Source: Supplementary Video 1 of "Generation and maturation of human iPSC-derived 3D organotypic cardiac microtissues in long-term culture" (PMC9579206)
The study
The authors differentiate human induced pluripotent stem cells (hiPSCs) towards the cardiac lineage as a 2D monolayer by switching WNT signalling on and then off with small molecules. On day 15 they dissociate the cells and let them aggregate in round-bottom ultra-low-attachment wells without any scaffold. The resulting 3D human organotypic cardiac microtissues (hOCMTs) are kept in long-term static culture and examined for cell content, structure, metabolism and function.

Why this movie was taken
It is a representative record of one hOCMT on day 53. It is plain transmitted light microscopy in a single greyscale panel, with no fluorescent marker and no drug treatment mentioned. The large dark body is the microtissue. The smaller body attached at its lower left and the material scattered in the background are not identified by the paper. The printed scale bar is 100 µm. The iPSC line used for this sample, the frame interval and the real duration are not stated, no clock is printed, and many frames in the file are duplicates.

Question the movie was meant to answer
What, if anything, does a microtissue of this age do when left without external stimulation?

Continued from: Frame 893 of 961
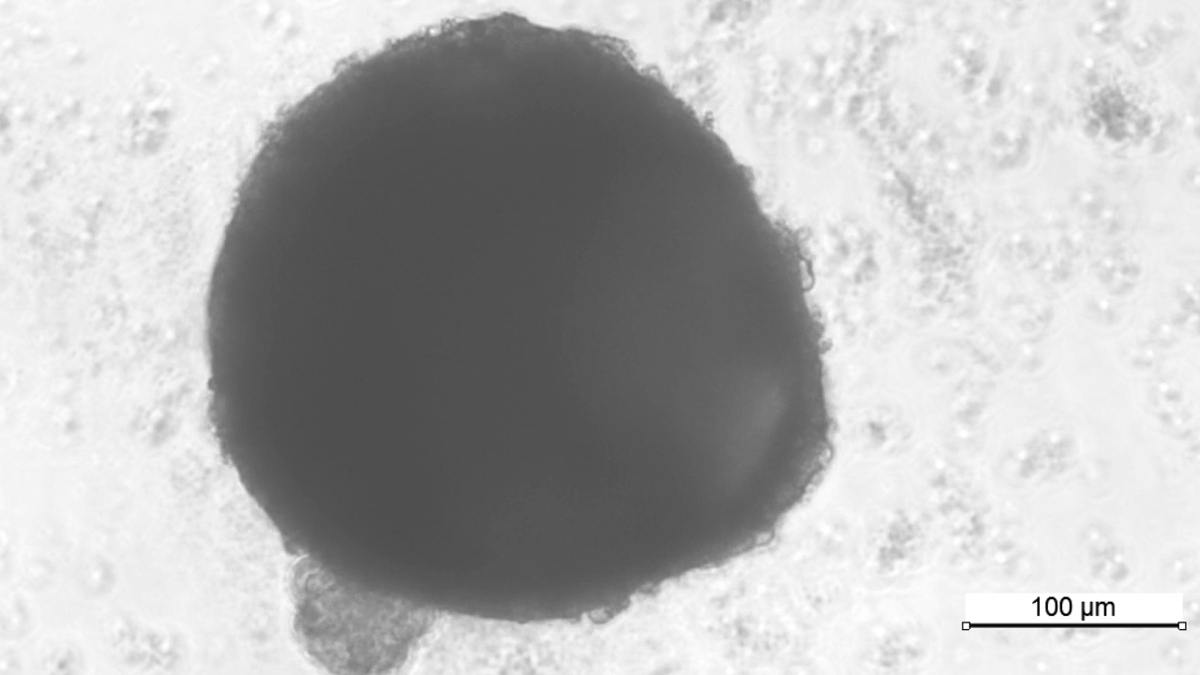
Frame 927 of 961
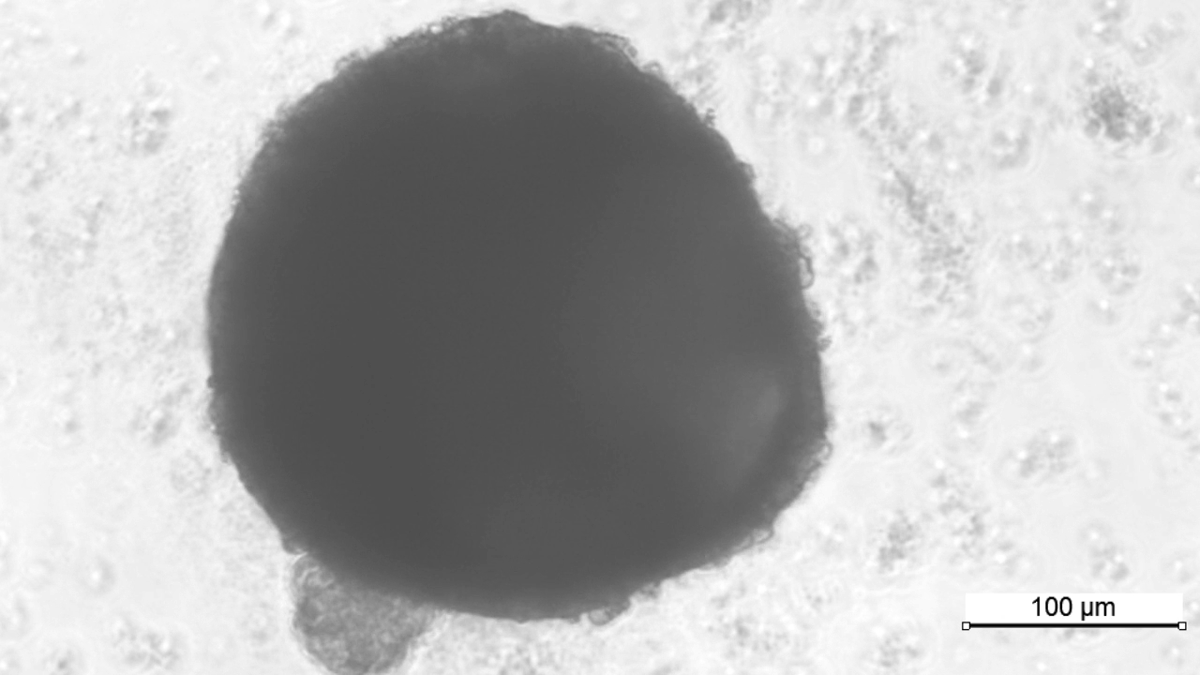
The microtissue finishes its relaxation, rests, and by frame 927 is entering the next unpaced beat. From frame 893 the flanks creep back the last 2 µm and settle by about frame 911, a slow tail that fits residual sarcomere tension fading as calcium is cleared and passive tissue recoiling. They hold still through frame 921.

By frame 927 the paler flank and its surface cells have moved about 3 µm away from rest and the opposite flank about 2 µm, and the translucent zone's streak has softened. The body is therefore about 0.7 µm narrower although most of the swing has not happened yet. As in the previous beat, slight shortening probably leads the full rocking movement, though a difference this small could also come from tilt.

The stroke is caught part-way, so its onset is fast but not instantaneous. It comes about 50–58 frames after the last, when the intrinsic pacemaker was due to fire. The attached lobe has moved 1–2 µm, following the body.

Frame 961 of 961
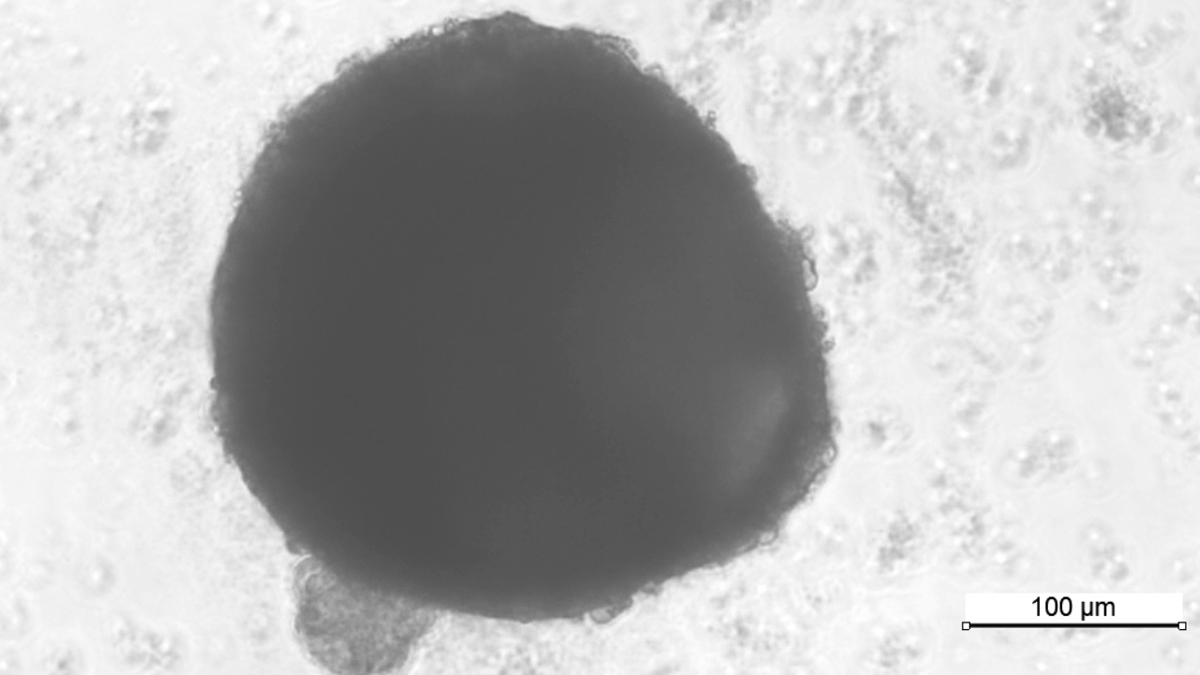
The microtissue completes the beat it was entering at frame 927 and relaxes to rest without stimulation. Both flanks reach full displacement of about 7 µm by frame 933 and hold through frame 938. About a third of the distance is recovered by frame 944 and more than two thirds by frame 950, and the tissue is within about half a micrometre of rest from frame 955. This again favours the swing as systole, with coupled sarcomeres shortening quickly, then losing tension over about three steps as calcium is probably cleared and passive tissue recoils.

The rim on the side away from the attached lobe bulges outward by 1–2 µm during the swing but not during the return, so the tissue takes different paths out and back. That fits an active stroke followed by passive recoil better than a simple push and pull by fluid. The width stays within 1 µm of its resting value, the translucent zone blurs and recovers, and the attached lobe follows about half as far as the body.

The movie's answer is that at day 53 this hOCMT moves repeatedly and roughly regularly without pacing, with no visible fatigue. Automaticity and electrical coupling are the likeliest basis, but voltage, calcium, force and real beat rate remain unmeasured.

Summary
At day 53, this scaffold-free ball of hiPSC-derived cardiac cells moves cyclically without pacing, most likely because coupled cardiomyocytes contract and relax. Probable rest is the position toward the paler flank (frames 277 and 915, for example). From there both flanks swing about 6–8 µm away (frames 243 and 729), then return, while the background stays fixed. Frame 1 already shows a relaxation in progress. Nineteen full strokes follow, near frames 41, 87, 143, 199, 243, 291, 339, 387, 433, 481, 535, 579, 625, 681, 729, 775, 825, 875 and 929. They are 44–56 frames apart, 49 on average, without visible run-down.

In other hiPSC cardiomyocytes, spontaneous depolarisation spreads through gap junctions, calcium triggers sarcomere shortening, and calcium removal permits relaxation; contraction is quicker than relaxation (PMC3984432). The strokes here fit this: each is complete within one or two distinct images, whereas recovery usually takes three or more, although in some beats most of it is sudden and only the tail is slow (433–461, 729–771). Systole is therefore the likely label for the swing away from the paler side. Width falls by less than 1 µm, so rocking dominates.

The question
Left without external stimulation, the microtissue moves repeatedly and fairly regularly to the end of the movie, most likely by spontaneous beating. The movie clearly answers whether it moves: rest and displaced states alternate throughout, and full cycles are best seen at frames 243–277, 277–329, 474–519 and 911–955. Matching displaced positions at 243 and 729 and rest positions at 277 and 915 show sustained amplitude.

It answers only partly how this happens. Automaticity and electrical coupling are strong inferences, but voltage, calcium and force are not imaged. In the study's companion day-50 recordings, movement events were smaller and rarer with 1 µM verapamil than before it, as expected if L-type calcium entry drives the beat, but that is one pair of recordings of another preparation. Beat rate cannot be given because real time is unknown and frames are duplicated. Nor does one sample show how typical this is.

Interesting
The ball rocks with almost constant width, but it narrows by about half a micrometre when the swing has barely begun (frames 191, 235, 281, 723, 865 and 923), and it takes a different path out than back. Sarcomere shortening may come first and be turned into tilt by the contact with the dish or lobe. I am confident of the rocking, less sure of the order, since tilt could mimic so small a narrowing. Side-view or light-sheet strain mapping, freeing the tissue from contacts, and sarcomere staining would separate these; blebbistatin should stop the movement if it is actomyosin-driven.

The translucent zone sharpens at probable rest and blurs with each swing. It could be a cavity or thin wall that deforms, or simply an optical effect of tilt. The link to the cycle is clear, a cavity is speculative. Optical coherence tomography during beating, then sectioning, would test it.

The displaced phase seems to vary in length between beats (short near 143 and 339, long near 681 and 775) while the rhythm stays roughly regular. Calcium clearance or repolarisation might vary, but confidence is low because each distinct image typically lasts about eight frames, so durations are coarse. Simultaneous voltage, calcium and motion recording with true timestamps would decide.

